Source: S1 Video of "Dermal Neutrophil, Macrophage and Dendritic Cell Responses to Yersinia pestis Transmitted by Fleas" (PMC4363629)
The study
The authors let fleas feed on the ears of anaesthetised mice and image the living skin by confocal microscopy, to examine how innate immune cells respond to flea bites with or without plague bacteria.

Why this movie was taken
It is the uninfected-bite condition; no bacteria are involved. A LysM-eGFP mouse was bitten by 2 uninfected fleas. Green is eGFP: bright cells are neutrophils, dim cells are macrophages. Blue is Sytox Blue, staining nuclei of cells damaged by the bite, shown only in the first few seconds to locate bite sites. Red is Qtracker655, an injected vascular dye that leaks where vessels are damaged; it is not evident in the first frame supplied. White arrowheads, added by the authors, mark three example eGFP-dim macrophages. Single panel, 20x objective; Z stacks every 2 min for about 4 h, starting about 15 min after feeding. The printed clock counts from the start of imaging. No scale bar.

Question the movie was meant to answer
Do the number, position or movement of eGFP-bright and eGFP-dim cells change around uninfected flea bite sites over about 4 h, and if so, where and when?

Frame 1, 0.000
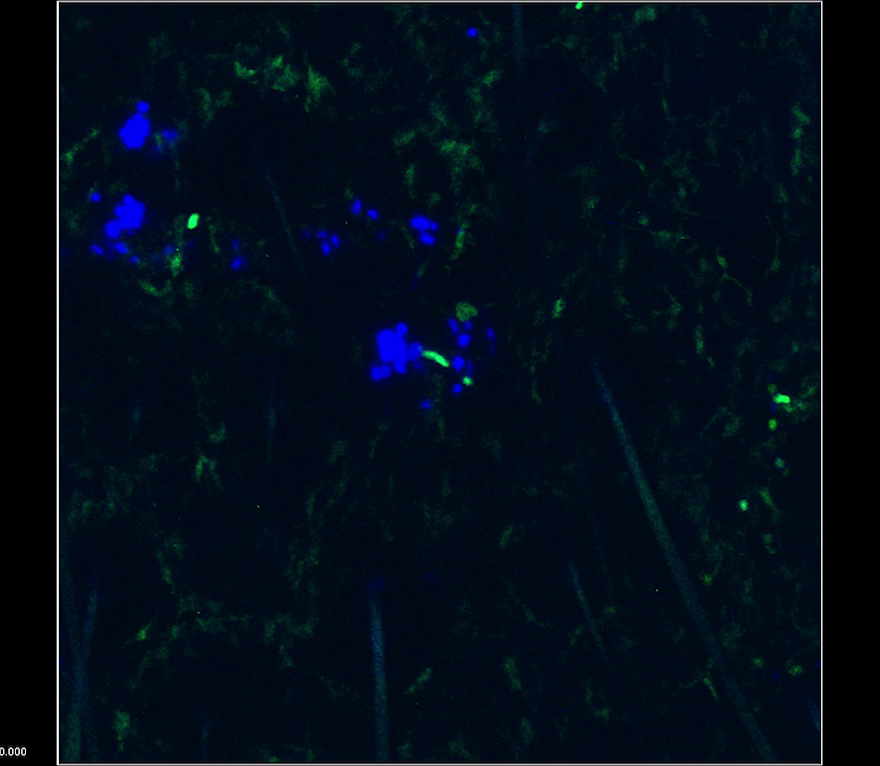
The dermis of a mouse ear is a collagen-rich tissue threaded with vessels and patrolled by resident macrophages, which sample debris and sense injury. Neutrophils mostly circulate in blood and, in other wounds, leave venules and crawl toward cues from dying cells and activated macrophages. A flea probes with piercing mouthparts, so even a sterile bite kills cells, may breach vessels and deposits saliva. With no bacteria present, the movie tests how much recruitment the bite alone provokes.

About 15 minutes after feeding, the injury is already made but the cellular response is sparse. Sytox marks damaged nuclei in three dense clusters, with smaller groups scattered between them, so the two fleas probably probed several times. Only a handful of eGFP-bright neutrophils are present: one lies near a damage cluster, an elongated one and a smaller bright body sit among the dead cells of another, and a few more are far from the main clusters. The elongated cell may be crawling or confined in a capillary; one frame cannot tell. eGFP-dim macrophages form a patchy, often branched network through the dermis, with no obvious gathering at the bites. No vessel carries visible Qtracker in this view, so the dye channel is probably not displayed and vessel damage cannot yet be judged.

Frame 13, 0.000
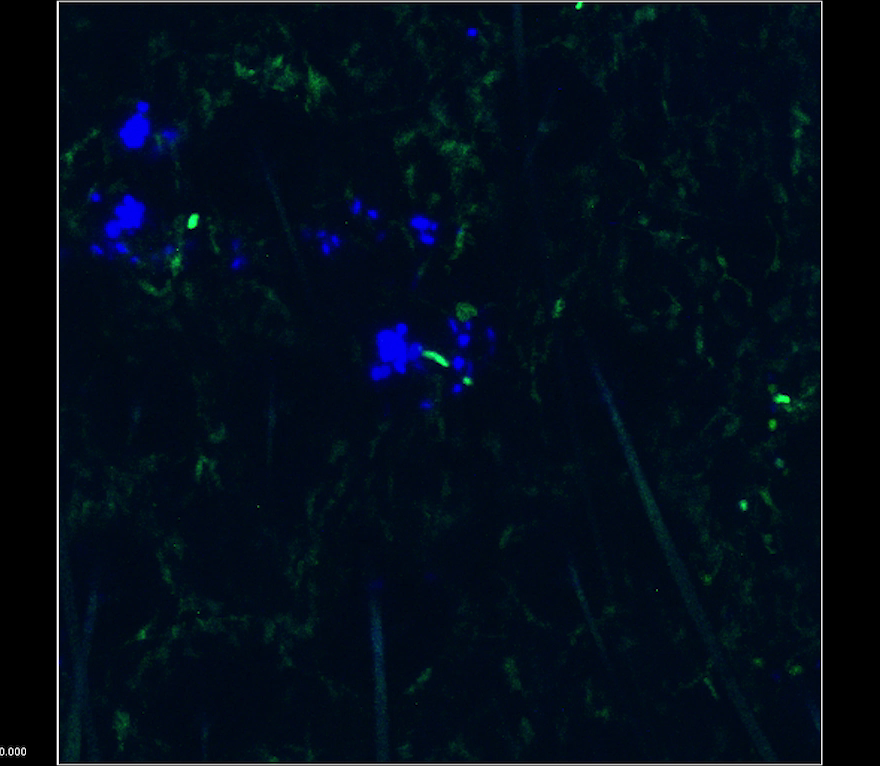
The tissue has not advanced: the clock still reads 0.000, and every neutrophil, macrophage and Sytox-marked nucleus keeps its place and shape. This is the first time point held on screen to show the bite sites, so the cells' stillness says nothing about whether they are motile. The elongated neutrophil among the damaged nuclei could still be crawling or confined in a capillary.

The held view does fix the baseline: dead cells concentrated at the bites, few neutrophils, and macrophages spread through the dermis without obvious gathering. Recruitment would show as more eGFP-bright cells near those clusters, and a macrophage response as dim cells shifting or extending toward them. The long, straight, faint shafts are probably autofluorescent hairs rather than vessels, so they should not be read as routes for neutrophil entry.

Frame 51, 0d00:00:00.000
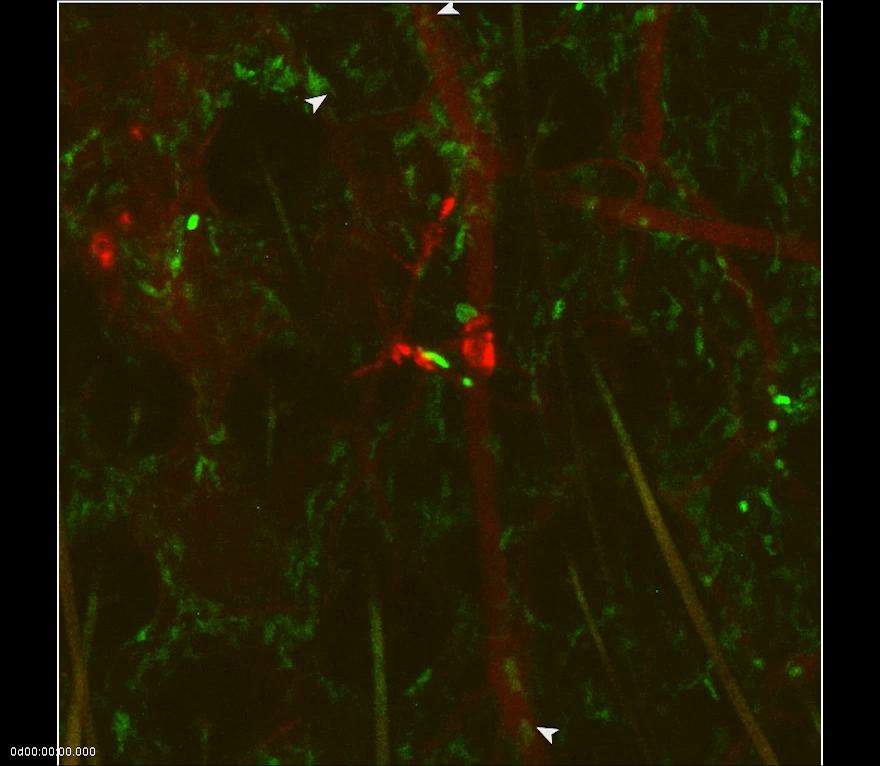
No biological time has passed: the clock is still at zero and every eGFP cell keeps its place, but the vascular dye, Qtracker, now replaces the Sytox view and shows where the fleas damaged vessels.

Intact vessels carry smooth, moderate dye, whereas intense deposits coincide with the damaged nuclei or lie close beside them: on the wall of a large vessel, along fine branches beside it, and at the other two clusters, where a faint haze also spreads through the dermis. Punctured vessels have probably let plasma escape, with some dye trapped in clots or against injured walls.

The elongated neutrophil lies against a dye-rich fine branch, in line with it. That favours a cell lodged in or hugging a small vessel, though a projection cannot prove it. The macrophages' apparent brightening is a display change, not activation. The straight shafts do not join the vessel network, which supports hairs.

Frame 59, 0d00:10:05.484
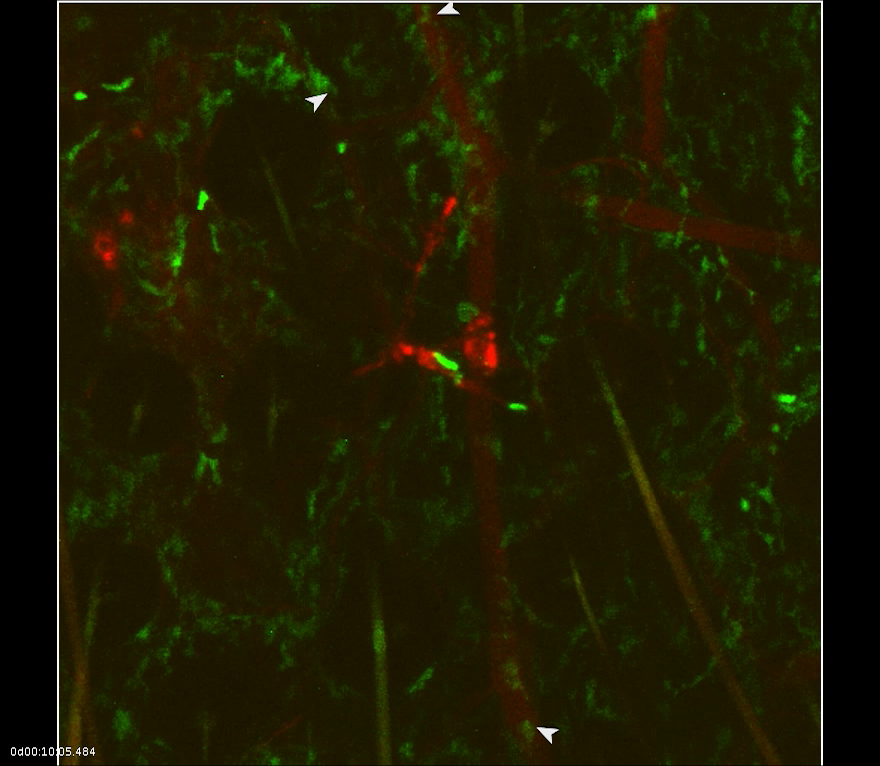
Neutrophils are trafficking through the bitten skin, but they are not yet accumulating at the bites. Several eGFP-bright cells show up at one time point and are gone by the next, including one beside the central damage and others along fine vessels farther away. That turnover fits cells passing through or pausing in the microcirculation.

The elongated neutrophil shifts less than a body length toward the large vessel, staying aligned with its dye-rich branch. By 10 minutes Qtracker brightens along that branch and faintly on across the large vessel, to another bright cell at the far end of the same track, while dye in the large vessel itself fades. The branch therefore probably still takes in plasma intermittently, which strengthens the case for neutrophils in or along a small vessel, though the projection cannot exclude tissue crawling.

Near the other bite, a neutrophil changes from rounded to wedge-shaped and crawls about two cell lengths away from the dye deposits, mostly between 7 and 10 minutes, so it is motile but not homing to them. Two bright cells newly appear beyond that bite.

The macrophage network, including the marked cells, holds position. Elsewhere the deposits do not spread and the haze weakens, so major continuing leakage is unlikely.

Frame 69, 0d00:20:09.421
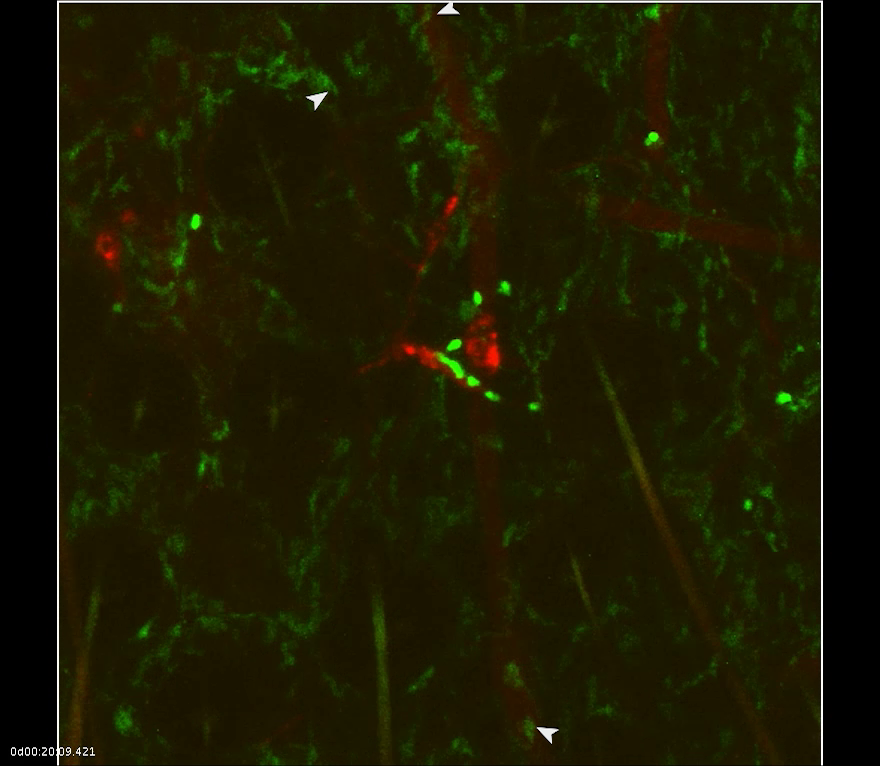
Neutrophils are now accumulating at the central bite, where a large vessel and its fine branch are damaged. Two bright bodies there become about seven in ten minutes: additions appear first at the upper edge of the large vessel's dye deposit and behind the elongated cell, then across the vessel, and finally between the vessel and its branch. Those on the branch form a broken file. Qtracker flares along the line of that file at 13 minutes, has largely faded by 17 and returns by 20, as if plasma enters the injured branch in pulses past the cells. That pattern and the cells' arrival beside vessels favour delivery by blood, though exit through the wall is not resolved.

Dead-cell products and activated endothelium probably start this capture, and early neutrophils may amplify it; in other sterile wounds they do so through leukotriene B4.

Recruitment is uneven. The neutrophil near the other bite stretches, then rounds up back where it began, while bright cells beyond it are gone. A small round body starts to brighten on the far side of that bite at 17 minutes. A round neutrophil remains on a distant vessel for several minutes, probably adherent. The marked macrophages hold position, so neutrophils are responding without visible macrophage migration.

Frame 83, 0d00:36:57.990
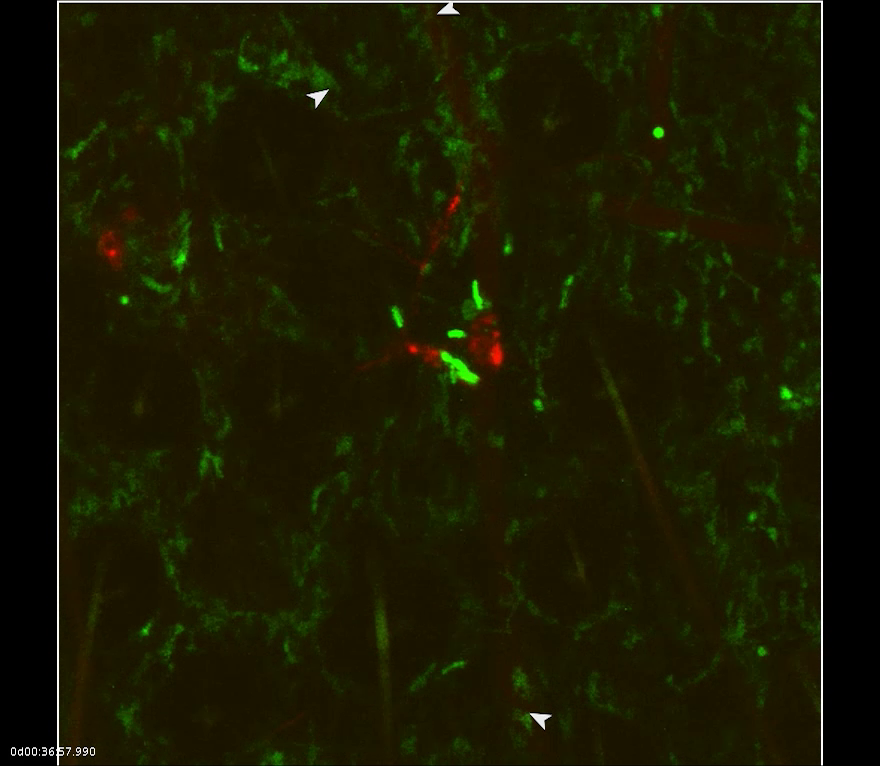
The neutrophil response at the central bite has shifted from rapid gain to turnover and local rearrangement, with the bright-body count roughly level. Cells on the damaged branch close their gaps within minutes and pack into a thick cluster, while another reappears behind them near 33 minutes and is gone or merged by 37. Above the large vessel's dye deposit, a neutrophil stretches into a rod, and a new cell appears on the far side of the branch and lengthens. These changes suggest active crawling and local retention, probably through adhesion and chemoattractants, but the cells' exit from vessels remains unresolved.

Attraction is incomplete: a neutrophil beyond the large vessel changes shape and dims but stays at the same spot, perhaps adherent or changing depth. At the other bite, the motile neutrophil disappears by 23 minutes, and two cells beyond it come and go, while the small round body brightens gradually without moving. The gradual brightening is unlike a cell crawling in, so it may be one settling into focus or a dying cell. The round neutrophil on the distant vessel stays put, consistent with firm adhesion.

Most macrophages hold position. The lowest marked one shifts less than a body length toward the central bite, barely more than the tissue's own drift, so migration is at most beginning. The dye does not spread beyond the injured branch.

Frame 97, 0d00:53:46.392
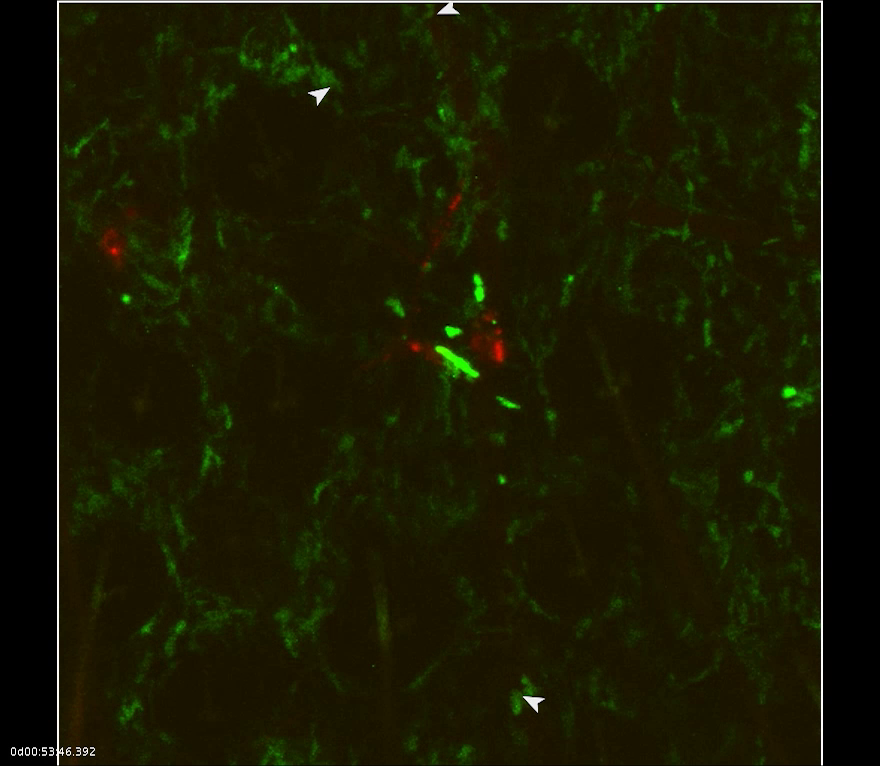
Neutrophils are still being held at the central bite, with little net gain, while their contacts keep changing. By 40 minutes a rounded one sits at the dye-rich end of the branch file. By 44 minutes the file is a continuous band, which then shortens into a straight rod, as cells packed in or along a narrow vessel might look. A second body joins the one above the large vessel's deposit and stays beside it.

The neutrophil that had paused beyond the large vessel stretches at about 47 minutes and crawls back toward the injury, about three cell diameters by 54. It leaves a dimmer body behind, either a macrophage or a second, deeper neutrophil. Its restart after a long pause suggests that it regained an attractant gradient.

The distant round neutrophil has left its place by 40 minutes, so its adhesion was reversible. Beside the other bite, the small round body stays put without recruiting others.

The lowest marked macrophage moves about a body length toward the central bite, clearly more than its neighbours, so directed migration has probably begun, but the other marked cells barely move.

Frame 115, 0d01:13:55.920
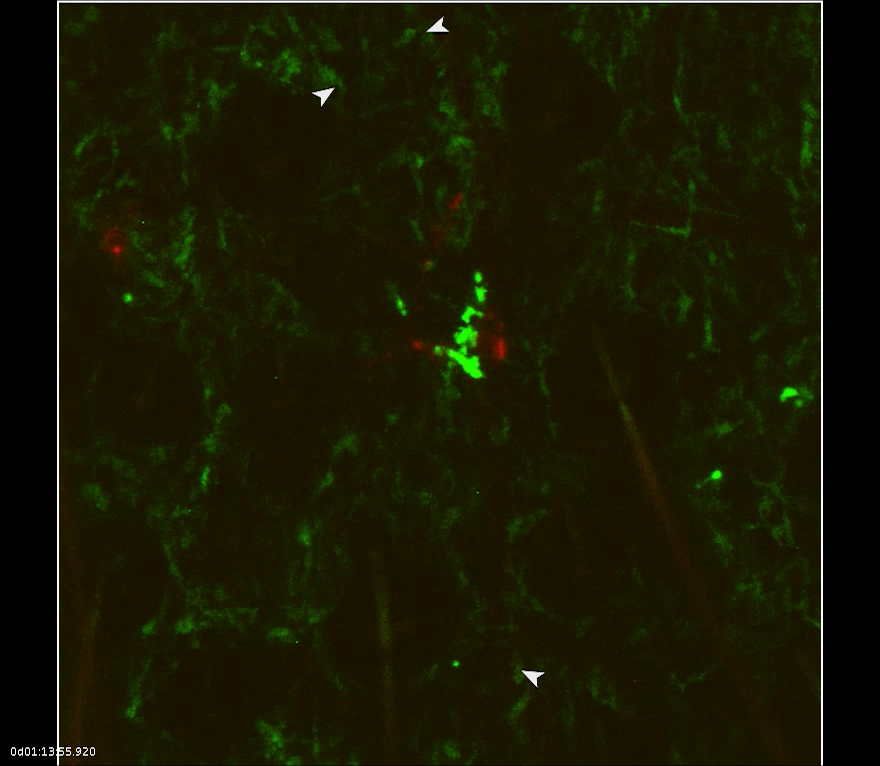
Neutrophils are accumulating again at the central bite and gathering into a cluster, with bright area there up by over 40% by 74 minutes. Two cells beyond the lower end of the branch at 57 minutes file inward, and by 60 the straight rod is ragged, with a body at its lower end. The dimmer body beyond the large vessel brightens at 57 and is gone by 60, when an elongated neutrophil appears nearer the vessel. That cell crawls about six cell diameters in seven minutes, reaching the large vessel's deposit by 67, and is no longer separate by 74. Its steady, vessel-crossing path is good evidence of directed crawling, though it may pass over or under the vessel.

Meanwhile lobed cells pile up on the rod's upper side, and an irregular chain links the branch to the pair above the deposit. Such spreading beyond the branch's line suggests some cells now crawl in tissue, probably drawn by damage signals and neighbouring neutrophils.

Several distant bright cells, including two round ones, come and go, while the other bite retains its small round body, so retention remains local.

Two marked macrophages shift slowly toward the central bite from opposite sides, which tissue drift cannot explain; the third only moves with the tissue. This strengthens the hint of directed macrophage migration, though none has arrived.

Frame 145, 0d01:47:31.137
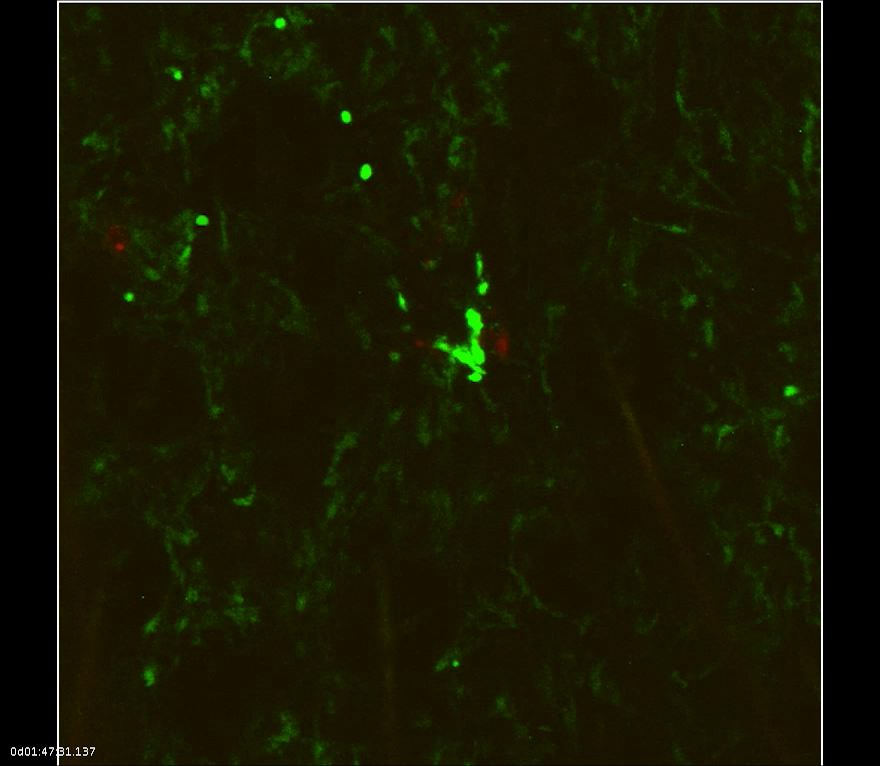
Neutrophils at the central bite keep accumulating while they consolidate: the cluster's bright area grows by a third or more, mainly between 87 and 104 minutes, and then levels off. By 77 minutes the irregular chain has merged with the branch rod. A cell appears beyond the large vessel by 84 minutes and later ones lie successively nearer, until at 94 an arm reaches across the dye deposit. An elongated cell lies below the cluster at 87 and a rounder one closer in at 91, in contact by 94. These sequences suggest cells crawling in from beyond the vessel and from below, guided by neighbours and dead-cell products. By 101 minutes the arm is absorbed or gone and the mass is compact.

Between 104 and 107 minutes, five smooth, round bright cells appear between the two bites and farther out. Their shape and abrupt arrival suggest neutrophils newly arrested in vessels rather than crawling in tissue. The other bite keeps its single small round body.

Two marked macrophages continue toward the central bite from opposite sides until their arrowheads fade, strengthening the case for directed migration; the third barely moves. The dim network thins in places far from the bite, perhaps through similar movement, though bleaching and focus drift could contribute.

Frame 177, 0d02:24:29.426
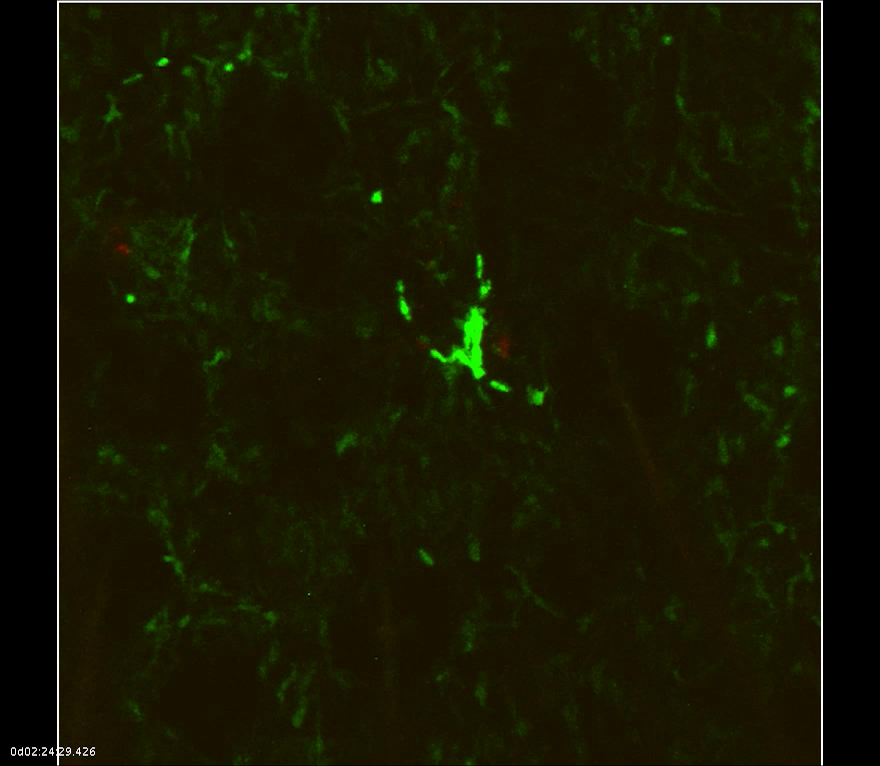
Neutrophils at the central bite are in a holding phase: the cluster persists with little net growth while its arms reshape and cells are exchanged at its edges. At 111 minutes, a body lies by the dye spot between the cluster and two cells lined up beside it; by 118 it is no longer separate, so it has probably joined. From 124 minutes, short bodies appear just below the cluster, nearer at 128 and 131, bright and elongated at 138 and 144, but absent at 134 and 141. They may be one cell joining and leaving or several using the same route, so inward and outward traffic cannot be separated. Beyond them, a dimmer body stretches, curls and rounds up without clearly homing; it could be a macrophage or a deeper neutrophil.

Most of the round neutrophils scattered through the dermis are gone by 111 minutes, supporting transient arrest in vessels. Another, present by 124 minutes, changes shape and creeps slightly toward the central bite. Short rods that come and go elsewhere fit capillary traffic.

The other bite still keeps one small round body. Macrophages rearrange, but their arrival at the cluster is not clear, and the dye does not spread.

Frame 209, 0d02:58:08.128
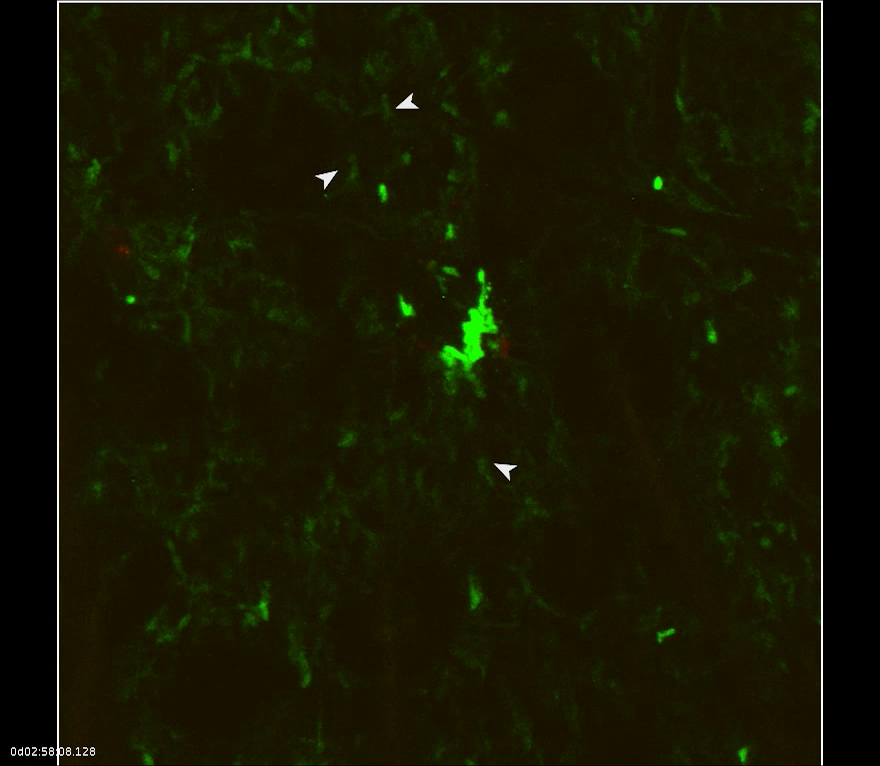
Macrophages are now moving toward the central bite while neutrophil exchange there continues with little net growth. The authors' arrowheads return by 171 minutes. Over the next seven minutes two marked macrophages advance from above and one from below, whereas the dye deposits and a distant round neutrophil hold position. Opposing movement in a stable field argues for directed migration, probably toward dead-cell products, saliva or signals from the neutrophils. Dim bodies also collect above the cluster and fringe its underside; some may be macrophages arriving, though deeper neutrophils could look similar.

The cluster's arms fold and re-extend. A bright body repeatedly occupies the dye spot between it and the neighbouring file, and that file has shortened to one wedge-shaped cell by 178 minutes, so members have probably crawled in. A rod and a round cell appear below the cluster at 165 minutes, where earlier cells stood, and are gone by 171, suggesting a shared route, perhaps a small vessel.

The other bite still keeps just one round cell.

